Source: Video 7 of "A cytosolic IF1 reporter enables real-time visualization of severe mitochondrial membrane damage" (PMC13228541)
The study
The authors injure the epidermis of living, immobilised C. elegans, mainly with a UV laser, film the mitochondria, and study how MAI-1 behaves. MAI-1 is a small worm protein related to the ATP synthase inhibitor IF1, but without a mitochondrial targeting sequence.

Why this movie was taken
It belongs to a set comparing MAI-1 with mitochondrial membrane potential after wounding; here a small laser wound is aimed at individual tubular mitochondria. The worms express MAI-1::GFP in the adult epidermis (col-19 promoter; green) and are stained with TMRE (magenta), a dye whose signal reports mitochondrial membrane potential. Single view, both colours merged, spinning-disk confocal, single plane. The yellow and white arrowheads mark two mitochondria the authors chose to follow. The printed clock (min:s) runs from -00:10 to 02:30, about 2 s per frame; zero is presumably the wounding. The caption gives a 10 µm scale bar, but the related figure says 5 µm, so the scale is uncertain.

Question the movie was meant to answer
After a small laser wound, how do the TMRE and MAI-1::GFP signals change over time at individual mitochondria, and how do the two signals relate?

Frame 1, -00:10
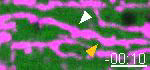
Before wounding, the epidermal mitochondria are energised and MAI-1 is spread through the cytosol around them. The adult worm epidermis is a thin, largely syncytial sheet, so these tubules lie in what is probably one shared cytoplasm. In each, the respiratory chain pumps protons out across the inner membrane, and ATP synthase uses their return to make ATP. TMRE, a permeant cation, accumulates in the matrix in proportion to that potential, and here it fills long, partly branched tubules strongly along their length, with some thinner, fainter stretches that may dip out of the focal plane.

MAI-1::GFP forms a diffuse pool between the tubules, with no visible enrichment on them, as expected for a protein without a targeting sequence, although strong TMRE could mask a little GFP in the merge. The two marked sites lie along what looks like one continuous profile, so whether they are separate mitochondria is not resolvable yet.

In other systems, IF1 acts inside the matrix, restraining ATP synthase from running backwards and burning ATP when the potential collapses. The laser wound will test whether damaged mitochondria lose their potential, whether cytosolic MAI-1 then gathers on or in them, in what order, and whether any change recovers or stays confined to individual tubules.

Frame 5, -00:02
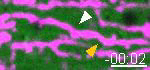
The mitochondria hold a steady potential through the last seconds before wounding, and MAI-1 stays in the cytosol. Across these roughly 8 s, TMRE remains strong in the main tubules, including the stretch between the two marked sites. The branches keep their layout, and the slight changes at faint tips and side stubs are no larger than frame-to-frame flicker. Proton pumping therefore appears to balance proton return and leak, although TMRE looks close to saturation in this display, so small dips could go unseen.

MAI-1::GFP remains diffuse between the tubules, with no tubule gaining visible signal. This makes the baseline useful: imaging light and immobilisation alone are not causing obvious depolarisation or MAI-1 recruitment on this timescale. A sharp change after time zero could then be attributed more confidently to the laser. The two marked sites still lie along one apparently continuous profile.

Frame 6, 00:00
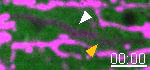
The laser wound has collapsed the membrane potential of the marked profile within one roughly 2 s interval. TMRE drops to a faint trace along almost its whole length, past both marked sites, while tubules running close by stay strongly labelled. That selectivity argues against a focus shift or general bleaching. Probably the inner membrane was breached or made permeable, letting protons rush back and dye escape. A connected inner membrane and matrix would carry the loss far from the hit, as a cable does, although direct laser bleaching may add to it locally.

The faint remnant is weaker and interrupted near the yellow-marked site, so two abutting mitochondria failing together remain possible. A small round body beside the yellow-marked stretch keeps its TMRE and is probably electrically separate.

MAI-1 shows no clear enrichment on the depolarised profile, whose trace is still dim against the cytosol. Loss of potential thus precedes any visible MAI-1 recruitment here.

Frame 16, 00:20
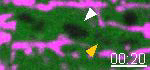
The depolarised mitochondria are now changing shape, while MAI-1 still stays outside them. Their last TMRE trace is gone by about 4 s, leaving MAI-1-poor silhouettes in the cytosol. Over the next 10 s the long central silhouette shortens and thickens into an oval, separated by MAI-1-filled cytosol from another dark stretch farther along the former profile. The tubule has probably swollen and broken up or retracted: water entering a permeable matrix could round it, and in this epidermis wounding is known to fragment mitochondria without DRP-1, through calcium and MIRO-1 (PMC7044169). A single plane cannot show whether thin bridges remain.

Exclusion of MAI-1::GFP shows that 20 s without potential has not been enough for visible recruitment or entry.

Nearby, thin branches lose TMRE, and one branch end becomes a separate small body that dims. The round body near the yellow mark dims only partly and still holds clear TMRE at 20 s, so it is a separate, energised compartment rather than a delayed casualty. Damage may be reaching the thin branches, though bleaching or focus could contribute.

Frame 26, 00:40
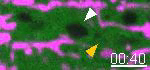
The two marked sites now begin to differ. At the white-marked site, the depolarised mitochondrion keeps rounding into a compact, sharply bounded oval that still excludes MAI-1, as expected if its matrix is swelling or the remnant is contracting. By the yellow mark, the faint MAI-1-poor silhouette blends into the cytosol by about 40 s. MAI-1 may be starting to gather on or enter this remnant, but it is no brighter than its surroundings, so thinning, retraction or movement out of the plane would look the same. Neither site regains TMRE.

A short mitochondrion next to the yellow-marked site dims progressively over the interval, unlike the roughly 2 s collapse at wounding. It is probably losing potential slowly, perhaps through calcium or oxidative stress near the wound, although focal drift could contribute. The large neighbouring tubules stay strongly labelled, so any spread remains local, but display saturation could hide modest losses in them.

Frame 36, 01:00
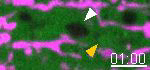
The yellow-marked remnant now fills with MAI-1 while the white-marked one still excludes it, and both stay depolarised for a full minute. At the yellow mark MAI-1::GFP climbs steadily from just below the cytosolic level, reaches it by roughly 00:48-00:54, and by 01:00 forms a faint patch about 10-20% above it. Thinning or movement out of the plane could only bring a silhouette up to cytosolic brightness, so passing that level supports entry into, or binding on, the remnant. The excess is still small.

The white-marked remnant has largely stopped rounding: it remains a compact oval that is dark in both signals. Whatever swelling or contraction shaped it has slowed, and its membranes apparently still keep most MAI-1::GFP out despite the lost potential. The two fates therefore separate while neither has potential.

Other silhouettes, including one beyond the yellow-marked site and a small one between the two marks, stay at or below the cytosolic level, so there MAI-1 entry and thinning remain indistinguishable.

The short mitochondrion beside the yellow mark stops dimming and regains part of its TMRE, so it has not progressed to collapse. The main neighbouring tubules keep strong TMRE, while one thin side branch loses its visible connection, through local thinning, fission or focus. Damage appears contained for now.

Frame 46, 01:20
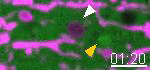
The injured mitochondria now take two different paths: some regain membrane potential, while the yellow-marked one goes on gathering MAI-1. TMRE returns first to the remnant farthest from the yellow mark, abruptly at about 01:10, and is strong by 01:20. A small, faint fragment between it and the white mark lights up at about 01:12-01:16. The white-marked oval begins at about 01:10-01:14 but stays much weaker until 01:20, when it is also rounder. These starts fall within a few seconds of each other, so a shared change in the cytosol may help trigger recovery, yet the very different rates suggest that the fragments are electrically separate. Their inner membranes must hold a proton gradient again, so any breach there was temporary; resealing or closure of a permeability pore, with resumed respiration, is likely. Fusion with an energised neighbour is possible, but no joining is visible.

At the yellow mark, the faint MAI-1::GFP patch grows steadily into a soft body about 1.4 times as bright as the nearby cytosol, without TMRE. It was already filling before any fragment repolarised, so the lost chance of recovery may have been set earlier. Potential loss alone seems insufficient for recruitment: MAI-1 probably marks lasting membrane damage, whereas the larger recovering fragments still exclude it.

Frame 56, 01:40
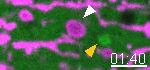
The two marked mitochondria now diverge into opposite states: one re-energises without visible MAI-1, while the other concentrates MAI-1 without TMRE. At the white mark, TMRE climbs steadily until about 01:36 and then begins to level off, so the inner membrane again holds a proton gradient. Dye uptake may lag behind the potential itself. The remnant also enlarges into a sphere with TMRE stronger at its rim, probably because its matrix is swollen and its inner membrane lies near the periphery. It now nearly touches a neighbouring tubule, but fusion is not resolved.

At the yellow mark, MAI-1::GFP brightens and tightens into a compact, better-bounded body. Passive entry alone would only equalise MAI-1 with the cytosol, so the excess suggests binding, possibly to exposed ATP synthase by analogy with IF1. The movie cannot identify the partner.

The farther recovered fragment keeps strong TMRE, again without visible MAI-1, supporting a link between MAI-1 and lasting rather than transient depolarisation.

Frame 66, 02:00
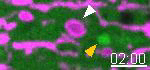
The two fates become more firmly separated: the white-marked mitochondrion keeps its regained potential while the yellow-marked remnant goes on concentrating MAI-1. There, MAI-1::GFP brightens gradually, most clearly after about 01:50, and fills a compact round body with no detectable TMRE. Continued gain suggests that binding sites are not yet saturated, or that more are being exposed. A weaker MAI-1 haze also emerges beyond it along the former profile, perhaps a second remnant starting the same process, though it has no clear edge yet.

At the white mark, TMRE rises slightly further, mainly at the rim, so the earlier levelling off was incomplete. The mitochondrion stays swollen: potential has returned before tubular shape. Its dimmer centre shows no MAI-1 enrichment and probably reflects an expanded matrix with inner membrane pushed outward. It still abuts the forked neighbour, but a dimmer boundary persists and fusion is not evident. The neighbour's lower branch loses its clear TMRE link to the main tubule, through thinning, fission or focus.

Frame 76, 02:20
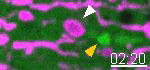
A second depolarised remnant, beyond the yellow-marked one along the former profile, now clearly gathers MAI-1. Its earlier haze brightens into an elongated body without detectable TMRE, separated from the marked remnant by a dimmer gap. A third, fainter MAI-1 haze emerges between the two marked sites, where a small MAI-1-poor silhouette lay earlier, so a further short piece of the profile is probably following. The marked remnant, already about twice as bright as the cytosol, gains only a little more. Because these remnants probably share one cytosolic MAI-1 pool, the delays suggest that each remnant's own state, such as membrane permeability or exposure of binding sites, sets when MAI-1 gathers. This repeat strengthens the link with lasting depolarisation.

At the white mark, TMRE rises in the formerly dim centre until it nearly matches the rim, and the mitochondrion becomes slightly more oval, still without visible MAI-1. Its swollen matrix may be condensing and its inner membrane spreading back inward, though the change is under a tenth and a small focus shift could look similar. It presses closer to the forked neighbour, but fusion remains unresolved.

The neighbour's lower branch regains its TMRE link by about 02:06, so its earlier gap was probably thinning or focus rather than lasting fission.

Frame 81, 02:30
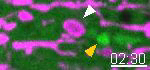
The wounded profile ends the movie with its fragments in the same two states, and the last 10 s bring only a slow further gain of MAI-1. The elongated remnant beyond the yellow mark brightens slightly and its outline becomes a little clearer, while the marked body stays brightest and nearly level, at about twice the cytosolic signal. Neither shows detectable TMRE, so MAI-1 is still accumulating where potential has not returned. The fainter MAI-1 haze between the two marked sites also strengthens a little, though it is still too blurred to outline.

The white-marked mitochondrion keeps its potential and excludes visible MAI-1, with TMRE about equal in centre and rim apart from a slight dimming of the centre in the last frame, too brief to interpret. Its size and oval shape do not change, so any return to a tubule has not begun.

Overall, potential falls within about 2 s, whereas MAI-1 exceeds the cytosolic level only after about 50-60 s at the yellow mark and about 90-100 s beyond it, and clearly only on fragments that fail to recover. That timing argues against MAI-1 recruitment causing the initial collapse, but these few fragments cannot show whether MAI-1 protects, prevents recovery or merely marks damage.

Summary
The epidermal mitochondria begin energised: their inner membranes hold a proton gradient that accumulates TMRE, while MAI-1 lies diffuse in the cytosol. At 00:00 the wound collapses the potential along almost the whole marked profile within about 2 s and largely spares its neighbours, so the profile was probably one electrically connected tubule or a few abutting ones. By 00:20 it has become separate remnants that exclude MAI-1 to different degrees. Their fates then diverge, and visibly so before any potential returns. At the yellow mark MAI-1 fills in gradually after about 00:25, passes the cytosolic level at about 00:50-00:55 and forms a compact body twice as bright as the cytosol by 02:00. The remnant farthest from it regains TMRE from about 01:10, a small fragment from about 01:12-01:16 and the white-marked one from about 01:10-01:14, so their membranes hold a gradient again, although the white-marked one stays swollen. A second remnant beyond the yellow mark gathers MAI-1 from about 01:30-01:40, clearly by 02:20, and a fainter third one between the marks follows late. Neither of the two clear MAI-1 bodies regains detectable TMRE by 02:30. MAI-1 in excess of the cytosol suggests binding, possibly to exposed ATP synthase, but the partner is not shown.

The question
The movie answers this partly: the time course is clear, the causal relation is not. TMRE falls within about 2 s (00:00), whereas MAI-1 exceeds the cytosolic level only about 50-60 s later, so potential loss precedes visible recruitment. At 01:00 both marked remnants lack TMRE, but the yellow-marked one is already slightly enriched in MAI-1 and the white-marked one excludes it. By 02:00 and 02:30 the signals are mutually exclusive at the marked sites: TMRE without visible MAI-1 at white, MAI-1 without TMRE at yellow. Depolarisation alone therefore does not ensure recruitment within this time; MAI-1 accompanies lasting loss. The delay is not fixed: after the larger wound in Video 4 of this study, MAI-1 is already on nearby mitochondria in the first frame after wounding, while in Video 6 the recovering mitochondria stay depolarised for about 3 min without gathering it. The merge could hide weak GFP beneath TMRE, and the few fragments from one wound cannot show whether MAI-1 prevents recovery.

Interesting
1. Early MAI-1 entry may predict fate. The two larger remnants that recover stay dark and sharply bounded until about 01:08, while the yellow-marked one fills and then exceeds the cytosol before any TMRE returns. Membrane rupture could admit MAI-1. Confidence is moderate: another pale patch along the profile fades to cytosolic brightness without ever becoming enriched, so fading alone is not enough. Test: z-stacks with outer-membrane and matrix markers across many wounds.

2. Fragmentation may rescue part of a wounded tubule. Recovering and failing remnants lie on opposite sides along one profile, so separation could isolate irreparable membrane. Confidence is moderate for separate fates, low for rescue. Test: move the hit site, and deplete *miro-1* with a matrix marker present; wound-induced fragmentation in this epidermis needs MIRO-1 and calcium but not DRP-1 (PMC7044169), so *drp-1* mutants would be the control.

3. Potential returns before shape. The white-marked mitochondrion repolarises as a swollen body with a slightly TMRE-rich rim, whose centre nearly catches up after about 02:10 while the body stays swollen, so a gradient may not require normal matrix architecture. Confidence is fairly high for the order, low for the internal structure. Test: an inner-membrane marker, correlative electron microscopy and longer imaging.

